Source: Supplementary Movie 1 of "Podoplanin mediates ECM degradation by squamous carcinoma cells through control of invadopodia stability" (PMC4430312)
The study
The authors ask whether podoplanin, a transmembrane glycoprotein upregulated in squamous cell carcinomas, is involved in invadopodia, the actin-rich projections of the basal cell surface with which invasive cells degrade extracellular matrix.

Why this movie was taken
To follow podoplanin and actin together in live cells. HN5 human squamous carcinoma cells stably expressing GFP-tagged podoplanin (PDPN-GFP) were transiently transfected with Lifeact-Ruby, which labels F-actin, and plated on unlabelled, glutaraldehyde-crosslinked gelatin, so matrix degradation cannot be seen here. The basal surface was filmed by confocal microscopy. Three panels show the same zoomed area: PDPN-GFP (left, grey), Lifeact-Ruby (middle, grey) and merge (right; podoplanin green, actin red). Numbers 1, 2 and 3 in the first frame mark individual invadopodia. The methods give one image every 30 s for 3 h, played at 10 frames/s; this file has 130 frames, so it may cover only part of that. No clock or scale bar is visible in the two frames checked.

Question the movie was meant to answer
How do podoplanin and F-actin behave over time at individual invadopodia, and how do the two signals relate in space and time?

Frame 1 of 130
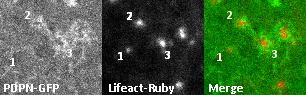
The basal membrane of this HN5 carcinoma cell is already studded with invadopodia, at apparently different stages. In invadopodia generally, Arp2/3 and N-WASP with cortactin build a branched-actin core that pushes the membrane into the matrix, while MT1-MMP delivered there cuts it. Podoplanin spans the membrane; its short cytoplasmic tail binds ezrin and moesin, which link to F-actin, and in other work it influences RhoA signalling. It could therefore help start a core, or arrive later and stabilise one. The order in which the two signals appear and fade is what this movie can test; with unlabelled gelatin, it cannot show which cores degrade matrix.

At this moment Lifeact-Ruby marks compact, strong cores at 2 and 3 and in an unnumbered neighbour of 3, but only a small, weak one at 1, which may be young or shrinking. PDPN-GFP lies across the whole membrane, as expected for an overexpressed membrane protein, and is enriched in ragged patches broader than the cores at 2, 3 and the neighbour. Site 1 and another distinct core away from the group show no clear enrichment, so an actin core can exist without obvious podoplanin accumulation. The GFP signal is too noisy to say whether the patches are true rings.

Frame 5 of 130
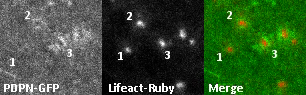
The cell is building actin at site 1. Its Lifeact-Ruby core strengthens step by step over about two minutes, if each frame is one 30 s image, so of the two options I gave, young fits better than shrinking. A second faint core, beside the unnumbered neighbour of 3, grows in the same way. Both probably reflect Arp2/3-driven branching outpacing disassembly, although a core pushing deeper into the focal plane would look similar.

At site 1, actin builds up without visible podoplanin enrichment, so core growth there does not seem to need a detectable cluster first. The other growing core lies at the edge of its neighbour's podoplanin patch, so its own share cannot be judged.

The established cores at 2 and 3 stay in place. At 3, podoplanin increasingly looks split to either side of the core, hinting at a surrounding zone where the membrane protein could be held by ezrin or moesin. At 2, its enrichment only fluctuates, with no clear loss of actin.

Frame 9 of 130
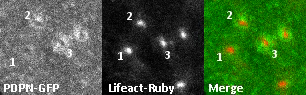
The invadopodia are diverging: one core matures while another is lost. Site 1 keeps adding F-actin until its core rivals those at 2 and 3, whereas the small core beside the neighbour of 3 fades over about two minutes and is gone. Its earlier growth was therefore a short-lived attempt, probably because disassembly (cofilin severing, for example) overtook branching, although withdrawal from the focal plane is possible.

Podoplanin now resolves into a ring around the core of 3's neighbour, with actin filling the dimmer centre, and into less complete rings at 2 and 3. This supports the surrounding zone I suggested at 3. Ezrin or moesin may tether podoplanin there, while the dense core may exclude it; sharper focus could contribute to the clearer outline.

At site 1, a faint podoplanin haze with a dim centre appears around the strengthened core in the last minute or so, about two minutes after its actin began to climb. It is much weaker than the rings at the pair, but here podoplanin arrives after actin. The isolated core still shows no ring.

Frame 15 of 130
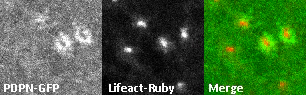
The cell is consolidating podoplanin around two established invadopodia while a core that has no ring dims. At 3 and its neighbour, the podoplanin outline wavers, then becomes two thick, nearly closed rings around persistent actin cores. Podoplanin is probably being retained at the rim, perhaps through ezrin or moesin, although focus may add to the sharpness.

The isolated core loses about two-fifths of its Lifeact-Ruby signal over about three minutes, as if actin disassembly now exceeds branching. The other cores stay strong, which argues against a field-wide focus change or bleaching, though local withdrawal from the focal plane is possible.

Site 1 keeps a compact core, slightly reduced by the end, and its faint podoplanin rim lasts for most of the interval before thinning. At 2, podoplanin stays weak and patchy while actin dips briefly and recovers, so the two signals need not rise together. A ring may favour longer core life, but so few sites cannot show whether it stabilises a core or simply gathers at stable ones.

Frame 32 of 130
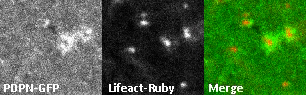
The cell keeps its ringed invadopodia for roughly another eight minutes while smaller actin assemblies come and go around them. At 3 and its neighbour, podoplanin stays enriched around lasting cores, but the rings repeatedly open, become lopsided and re-form, so podoplanin probably exchanges or rearranges in the membrane rather than being locked in place. Noise and focus add to this flicker.

Site 1 loses nearly half of its actin, then regrows to full strength; about a minute into the regrowth a faint podoplanin ring with a dim centre forms and lasts about three to four minutes, before actin drops again. For the second time here, podoplanin follows actin.

At 2, podoplanin holds a weak, incomplete ring for about five minutes, then shrinks to a spot on one side as a dark gap opens between 2 and 3 in the last minute or two. Lifeact-Ruby background also falls in the gap, so the basal membrane may be lifting there. The actin core persists.

Small satellite cores appear beside 2 and the neighbour of 3, the latter close to where an earlier one was lost, and another flares at the periphery. The isolated core regains strong actin within about two minutes without a ring, then dips sharply near the end, so unringed cores can regrow.

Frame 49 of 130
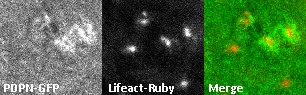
The cell holds open a dark gap in podoplanin between 2 and 3 for roughly eight and a half minutes while remodelling each invadopodium separately. Lifeact-Ruby background is also low in the gap, so the basal membrane has probably lifted from the matrix there, though local depletion or missing cortex is possible. Podoplanin at 2 is pushed into a thin, changing rim along the gap.

At 3 and its neighbour, actin cores persist as podoplanin shifts between open rings, filled patches and broken arcs. Late on, one of the pair gains broad podoplanin bands flanking its core without a matching rise in actin, while the other's ring loosens around a two-lobed core. Podoplanin abundance is therefore not simply tracking core actin; membrane flow, delivery or changing ezrin/moesin attachment could redistribute it.

At 2, the main core weakens while its satellite first grows, then dips and rebounds, suggesting local actin turnover.

Site 1 regains strong actin as its faint ring disappears, and the isolated core brightens, then partly fades, without a lasting ring. The peripheral core flares again and vanishes over about two and a half minutes, also unringed. Actin can therefore assemble and renew without visible podoplanin enrichment.

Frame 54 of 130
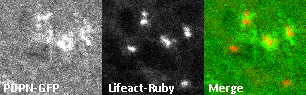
The cell closes the dark gap between 2 and 3 within about two and a half minutes, and podoplanin moves in as it does. A strand first runs from 2 along the gap, then shifting patches fill it. Over the same time the weakened core at 2 regains strong actin beside its satellite, probably through renewed branching, and podoplanin around it roughly triples, the two rising together. Membrane settling back onto the matrix would account for the filling of the gap and could bring 2 into better focus.

At 3 and its neighbour podoplanin shifts in opposite directions, while both actin cores persist. The one that had broad flanking bands first closes them into a thick ring, then thins to a ragged arc beside undiminished actin, having lost about a third of its enrichment. At the other, the two-lobed core consolidates into an elongated one as podoplanin tightens around it, briefly lies as parallel bands and then forms a compact ring. This suggests local control, perhaps through ezrin/moesin tethering or trafficking, with the rim partly following core shape.

Site 1 and the isolated core persist unringed. A faint, diffuse actin haze appears between them without matching podoplanin, possibly cortical filaments rather than a new invadopodium.

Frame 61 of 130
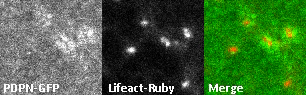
The cell lets invadopodium 2 run down over about three and a half minutes. The weaker of its paired cores vanishes within about a minute, while podoplanin gathers in an open crescent around the survivor; both signals then decline, podoplanin peaking just after actin. A brief, partial rim therefore does not guarantee stability. Disassembly probably outpaces Arp2/3 branching at 2, although withdrawal from the focal plane is possible.

At 3 and its neighbour, podoplanin again shifts separately. The invadopodium that had lost its ring rebuilds it around a strong core within about a minute, so the loss was reversible. The elongated one keeps a thick ring at first, then opens it into bands and fragments, while its core largely persists. A small side core between the pair flares to a sharp peak over about two minutes and halves over the next minute and a half, another short-lived assembly. Late weakening of podoplanin at all three sites may partly reflect focus or GFP bleaching.

Site 1 and the isolated core keep or gain actin, still unringed, and the diffuse haze between them disperses, as expected of transient cortical filaments.

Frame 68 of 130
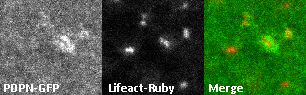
The cell again shifts podoplanin in opposite directions at 3 and its neighbour over about three and a half minutes. At the one nearer 2, fragments gather into a thick, nearly closed ring within about two and a half minutes, although its actin core does not strengthen and ends slightly weaker and two-lobed. At the other, a broad, broken ring shrinks to a small patch as its elongated core loses about a quarter of its actin. The recovery makes bleaching a poor explanation for the earlier weakening, and the opposite changes argue for local retention and release, perhaps through ezrin/moesin tethering or trafficking.

At 2, actin is not lost: a second small core emerges beside the weakened one, close to where its partner vanished, probably from renewed branching, with only faint podoplanin nearby. A peripheral core also appears beyond the pair in the last minute, unringed, at the spot where one flared earlier, so something there may favour repeated assembly. Of the two long-lived unringed cores, one stays strong and becomes elongated; the other ends dimmer. Podoplanin thus falls with actin at one invadopodium but gathers without an actin rise at another.

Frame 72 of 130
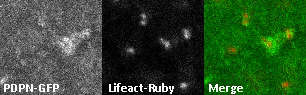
The cell opens the thick podoplanin ring around the invadopodium nearer 2 and begins to spread podoplanin toward its partner. The ring surrounds a dimmer centre for about a minute and a half. The partner's patch then extends a short tail toward it, and within one more frame a ragged band joins the two while the ring loses its outline. Lifeact-Ruby shows no matching actin bridge, and both cores persist. A small dark zone opens beside the partner at the same time, so a fold or local lifting of the membrane may explain the band as well as lateral flow or trafficking would. The full link is seen in only one frame.

Site 1's elongated core loses about half of its actin. Both signals dim across the field in this interval, so focus contributes, but the other established cores lose much less, and the isolated core first brightens, then fades back. The peripheral core beyond the pair falls to about a third over two minutes, another short-lived assembly. At 2, both small cores persist, the newer one slightly stronger, with only a faint podoplanin patch beside them.

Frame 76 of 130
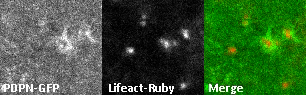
The cell breaks the podoplanin link between the paired invadopodia within about a minute, while both actin cores persist. A second strand then runs from 2 toward the nearer of the pair, fades, partly returns along much the same line and is gone by the end. Lifeact-Ruby shows no matching cable. Dark zones open beside the partner and then alongside the strand. Strand and darkness together suggest passing membrane folds or lift-off, so my earlier suggestion that podoplanin was spreading to the partner now looks less secure.

Around the invadopodium nearer 2, podoplanin passes from a filled patch to bands and back to a ragged, open ring with a spur. Its core strengthens late, and a small side core appears at the podoplanin rim, probably by new branching. The partner keeps strong actin as its podoplanin splits into flanking patches, then a short arc with a tail.

Site 1's core dims further, then more than doubles within about a minute and a half, still without a ring. The whole field brightens again over the same time, so refocusing adds to this, but the pair's cores gain far less. Both cores at 2 weaken despite the brighter field, suggesting net disassembly there.

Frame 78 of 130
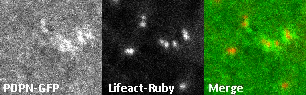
The cell builds up the side core between the paired invadopodia within about a minute, as the main core nearer 2 dims and separates into two lobes. The side core sharpens into a compact, distinct spot mostly in the last 30 s, consistent with new branching there. Competition for Arp2/3 or actin monomers could link the two changes, but that is a guess.

Around that main core, podoplanin first loses its spur and gathers into a thick horseshoe, then spreads into a filled, blurrier patch reaching the side core. This spread and the actin rise coincide too closely to order. At the partner, podoplanin rebuilds from a short arc into broad patches flanking a steady core, so the blurring is not simply a general loss of signal.

At 2, the stronger core partly recovers while a podoplanin crescent forms along one side of the pair, so the net disassembly I suggested was not sustained. The strong unringed core persists, now slightly two-lobed.

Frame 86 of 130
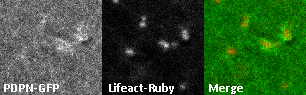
The cell holds the new side core for about three minutes, then lets it run down as podoplanin briefly bridges the paired invadopodia. Its Lifeact-Ruby spot stays near its peak, then loses more than half of its signal in the last minute, probably as disassembly overtakes branching; both signals dim across the field then, but its larger neighbours lose much less. Podoplanin may loop around it for one frame as it weakens, so enrichment does not preserve the core. Beside it, the two lobes of the main core merge and persist, while podoplanin passes from a broken ring to a patch and flanking spots.

Podoplanin then forms a sharp, continuous band through the fading side core to the partner, which is broken 30 s later, leaving a dark hollow beside the partner. No actin cable matches it. The bright edge against a darkened zone favours a passing membrane fold or local lift-off over podoplanin flow, though real depletion is possible.

The pair at 2 persists with passing podoplanin enrichment. Site 1's core stays strong for most of the interval, then loses over a third of its actin in the last minute, and the isolated core roughly halves. Part of this is probably focus.

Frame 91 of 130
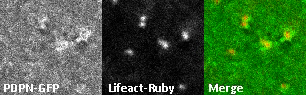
The cell nearly loses and then begins to rebuild site 1's core, while the side core finishes disassembling. Site 1's Lifeact-Ruby falls to a trace within about a minute and returns at the same place over the next minute and a half, to about half of its former strength, with no podoplanin ring. Remnant actin or scaffold could reseed Arp2/3 branching. However, both signals dim across the field over the same minute and the isolated core fades and recovers in step, while the pair stays visible, so brief withdrawal of this part of the membrane from focus explains it about as well.

Podoplanin gathers around the main core nearer 2, again sending a band toward the partner, then thins as it thickens around the partner. Both cores persist. A very faint Lifeact-Ruby strand may link them for one frame, too weak to call a cable.

At 2, a podoplanin crescent sharpens beside a darkened zone and then softens, while the two cores become similarly strong. With the dark zone persisting beside the partner, these paired bright edges and hollows further favour local membrane folding or lift-off, although depletion remains possible.

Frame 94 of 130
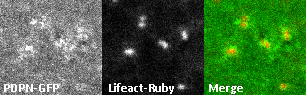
The rebuilt unringed core now gains both actin and podoplanin. Lifeact-Ruby strengthens over about a minute and a half until this is the strongest core in view. PDPN-GFP forms at most a faint haze beside it at first, then condenses in the last 30 s into a bright patch over and beside the core, with a weaker extension to one side. Here podoplanin becomes clearly enriched only after actin has recovered, which fits recruitment to, or retention at, an existing core, perhaps through ezrin or moesin. It is one frame so far and not a ring, so its persistence is untested.

The pair's podoplanin loosens into ragged fragments while both cores persist. The dark zone beside the partner narrows to a diagonal groove, widens again and largely fades within 90 s, which suits membrane lift-off and re-adhesion better than depletion.

At 2, podoplanin gathers briefly, disperses, then reappears as flanking spots as the paired cores dim slightly, so rearrangement there does not require actin growth.

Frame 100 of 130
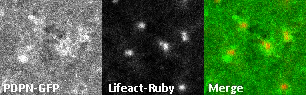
The cell now assembles a strong podoplanin ring around site 1's rebuilt core, well above the faint, passing rims it had early on. The patch spreads around the core within about 30 s, is clearest as a ring about a minute later, then shifts to one side and condenses into a compact spot beside the actin. The core's Lifeact-Ruby dips slightly, holds near its peak for about two and a half minutes and drops by about a fifth in the last 30 s, while podoplanin is still high. Podoplanin therefore arrived after actin recovery, persisted for about three minutes and did not prevent the later drop; ezrin or moesin could retain it as the core shrinks.

The isolated core also regains strong actin, and a faint podoplanin halo begins to show around it late on.

At 2, one of the paired cores disassembles within about a minute and a half. The survivor dims, then partly recovers as podoplanin retreats to a small off-core spot.

Podoplanin around the pair shifts from a connecting band to a ring at the invadopodium nearer 2, then a loop between both and separate patches, while both cores persist. The dark zone reopens and lengthens toward 2, consistent with renewed membrane lift-off, though local depletion remains possible.

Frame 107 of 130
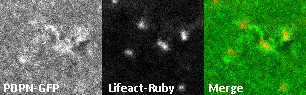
The cell keeps reshaping the membrane between its invadopodia over about three and a half minutes, while the actin cores hold position. Podoplanin briefly joins the pair as a broad patch, then separates. The dark zone toward 2 persists, a second opens beside the partner, and the two connect through a narrow groove between the podoplanin patches. In the last 30 s, a podoplanin strand appears along the groove's course between 2 and the nearer core, while the darkness beside the partner remains. No Lifeact-Ruby cable matches the strand. Such a rapid switch suits membrane lifting and folding back into focus better than lasting depletion, though flow or trafficking could contribute.

Both paired cores stay strong, with shifting lobes, so they tolerate this rearrangement. At the rebuilt core, the off-core podoplanin spot disperses into haze and weakly re-forms, while actin fluctuates without a clear trend; the enrichment is reversible and not matched to core actin. The isolated core, bare of podoplanin for most of the movie so far, now carries a weak halo, which forms as its actin passes its peak and thins as the core dims. This is again podoplanin lagging actin, although local withdrawal from focus could add to the late dimming.

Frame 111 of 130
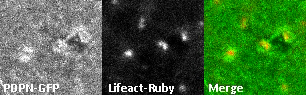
The cell appears to lift part of its basal membrane between the paired invadopodia while building up the rebuilt core. Beside the partner, the podoplanin-poor groove opens over two minutes into a broad hollow, where Lifeact-Ruby background also drops, most clearly in the last minute. Loss of both signals favours the basal cortex leaving the focal plane over podoplanin depletion alone. Podoplanin forms a broad loop around the partner, contracts to a patch, then extends an arm along the hollow's edge toward the other core, possibly a fold. Both actin cores persist, the partner's slightly dimmer at the end.

At the rebuilt core, F-actin strengthens as podoplanin changes from an off-core spot to a broad, uneven halo around it. The two now rise together, though podoplanin dips midway as actin climbs, so neither clearly leads.

At 2, the podoplanin strand disperses within 30–60 s and actin falls sharply, then partly returns as a dim, elongated core, probably net disassembly followed by weak regrowth.

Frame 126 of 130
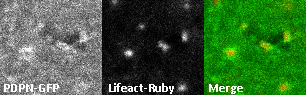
The cell keeps a stretch of basal membrane raised between the paired invadopodia for about seven and a half minutes, repeatedly reshaping its edges. Podoplanin lines both sides of the hollow, sends a spur across it, then outlines a sharply rounded gap before drawing back to a band along the core nearer 2 and a patch at the partner. Lifeact-Ruby background also stays low there, supporting lift-off, while both cores persist at the rim, perhaps as anchors.

Invadopodium 2 regains actin within about two and a half minutes beside a podoplanin patch, then shrinks to a small, dim core, so that enrichment did not secure its regrowth. At the rebuilt core, podoplanin is still broadly spread as actin dips, then thins; both are strong again at the end, so their coupling remains loose.

The isolated core recovers and keeps a weak podoplanin halo, so it is no longer bare. A core at the edge of the view brightens over about three minutes and is gone a minute later, and a faint peripheral core reappears late near the place of earlier flares, the latter without visible podoplanin enrichment.

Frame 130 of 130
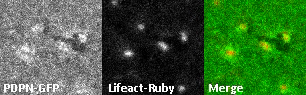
The cell closes much of the raised hollow's stretch toward 2 over about two minutes, while a dark pocket between the paired invadopodia shrinks only slightly. A podoplanin spur crosses the hollow from the partner's side late on, and within 30 s a narrow groove and the pocket beside the partner remain, probably as membrane re-adheres in part. The core nearer 2 dips, then compacts and brightens as its podoplanin band broadens into a patch.

Podoplanin thickens around the isolated core into its clearest halo yet, as its actin peaks and then falls. At 2, podoplanin gathers on the side away from the hollow as actin modestly recovers, too closely together to order. The rebuilt core dips and recovers inside a shifting halo. The faint peripheral core fades within about a minute.

Across the movie, actin cores can form, fade and renew without visible podoplanin enrichment. Where rings form, they gather around existing cores, and their signal tends to rise and fall with core actin or up to about a minute later. This fits recruitment or retention, perhaps through ezrin or moesin, better than initiation by a visible cluster. Whether podoplanin stabilises cores or aids degradation needs loss-of-function and labelled-gelatin experiments.

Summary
Invadopodia in this carcinoma cell are F-actin cores whose branching and disassembly are probably locally balanced. Podoplanin lies across the basal membrane and gathers around some of them. Times assume 30 s per frame (about 64 min in total).

Invadopodium 3 and its neighbour keep their cores throughout, while their podoplanin rings close, open and fragment within minutes. Site 1 builds actin over the first 4 min and gains faint, passing rings at about 3–7 and 12–17 min. It is then bare until its core nearly vanishes and returns at about 43–46 min, when podoplanin gathers strongly and persists as a shifting ring or halo. The isolated core dims and recovers at the same time and carries a weak halo from about 49 min. Invadopodium 2 splits, weakens and partly recovers repeatedly despite passing podoplanin patches. Smaller cores flare and vanish within minutes, several near places used before.

Dark gaps open in the membrane between cores: between 2 and 3 at about 15–25 min and again, intermittently, from about 44 min; and between the paired invadopodia, briefly at about 42–46 min and widely from 53 min. The stretch toward 2 is partly closed at the end.

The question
The movie answers this largely. In space, podoplanin surrounds or flanks the cores, leaving a dimmer centre where actin is densest (3 and its neighbour in frames 9 and 15; site 1 in frames 24–31). In time, the two are moderately coupled. After slow trends and field-wide dimming are removed, podoplanin at the rim rises and falls with the same core's actin at 1, 2, 3 and the neighbour (correlation about 0.6 at 1 and 2, 0.3–0.4 at the pair), together or up to about a minute later. At site 1 actin comes first on three occasions: frames 3–8, 22–26 and 89–94. At 2, podoplanin peaks just after actin and both then decline (frames 55–61), so enrichment does not guarantee stability. Strong cores can also stand for many minutes without podoplanin (frames 40–80 at 1 and the isolated core).

This favours recruitment to existing cores over initiation by a visible cluster. A review places podoplanin in the adhesion ring of invadopodia, recruited through ezrin/moesin binding and lipid rafts, and not needed for formation but promoting maturation and stability through RhoC–ROCK–LIM kinase–cofilin (PMC6386838). The first part fits these frames; stabilisation and degradation are not tested here. Noise could hide small clusters, and focus changes add to the shared fluctuations. The rings at 3 and its neighbour began before or early in filming.

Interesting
Small cores recur where earlier ones vanished: between the pair (frames 20, 58 and 79), beside the neighbour of 3 (frames 4, 24 and 33) and at the periphery (frames 29–38 and 67–68). A remnant scaffold, such as cortactin, Tks5 or adhesions, may mark these sites. Confidence is moderate to high for the recurrence and low for its cause. The near-loss and return of site 1 (frames 86–94) is weaker evidence, because the whole field dims and the isolated core fades with it. Z-stacks with a scaffold marker would test this.

Dark hollows with bright podoplanin edges open and close between persistent cores (frames 30–51, 99–106 and 110–130). Lifeact background drops in them too and recovers in the gap between 2 and 3 when it closes, so the cores may anchor a membrane that lifts and folds between them. Confidence is moderate; local depletion is possible. TIRF or interference reflection imaging with a neutral membrane dye would distinguish these.

Site 1 and the isolated core both become podoplanin-rich only after the same dip, late in the movie, although their actin had been strong before. A regional change in membrane contact, ezrin/moesin activity or podoplanin supply may decide this, or a change in focus. Confidence is high for the late enrichment and low for its cause. Tracking many cores with ezrin, moesin and MT1-MMP reporters on labelled gelatin, alongside podoplanin tail mutants, would test it.

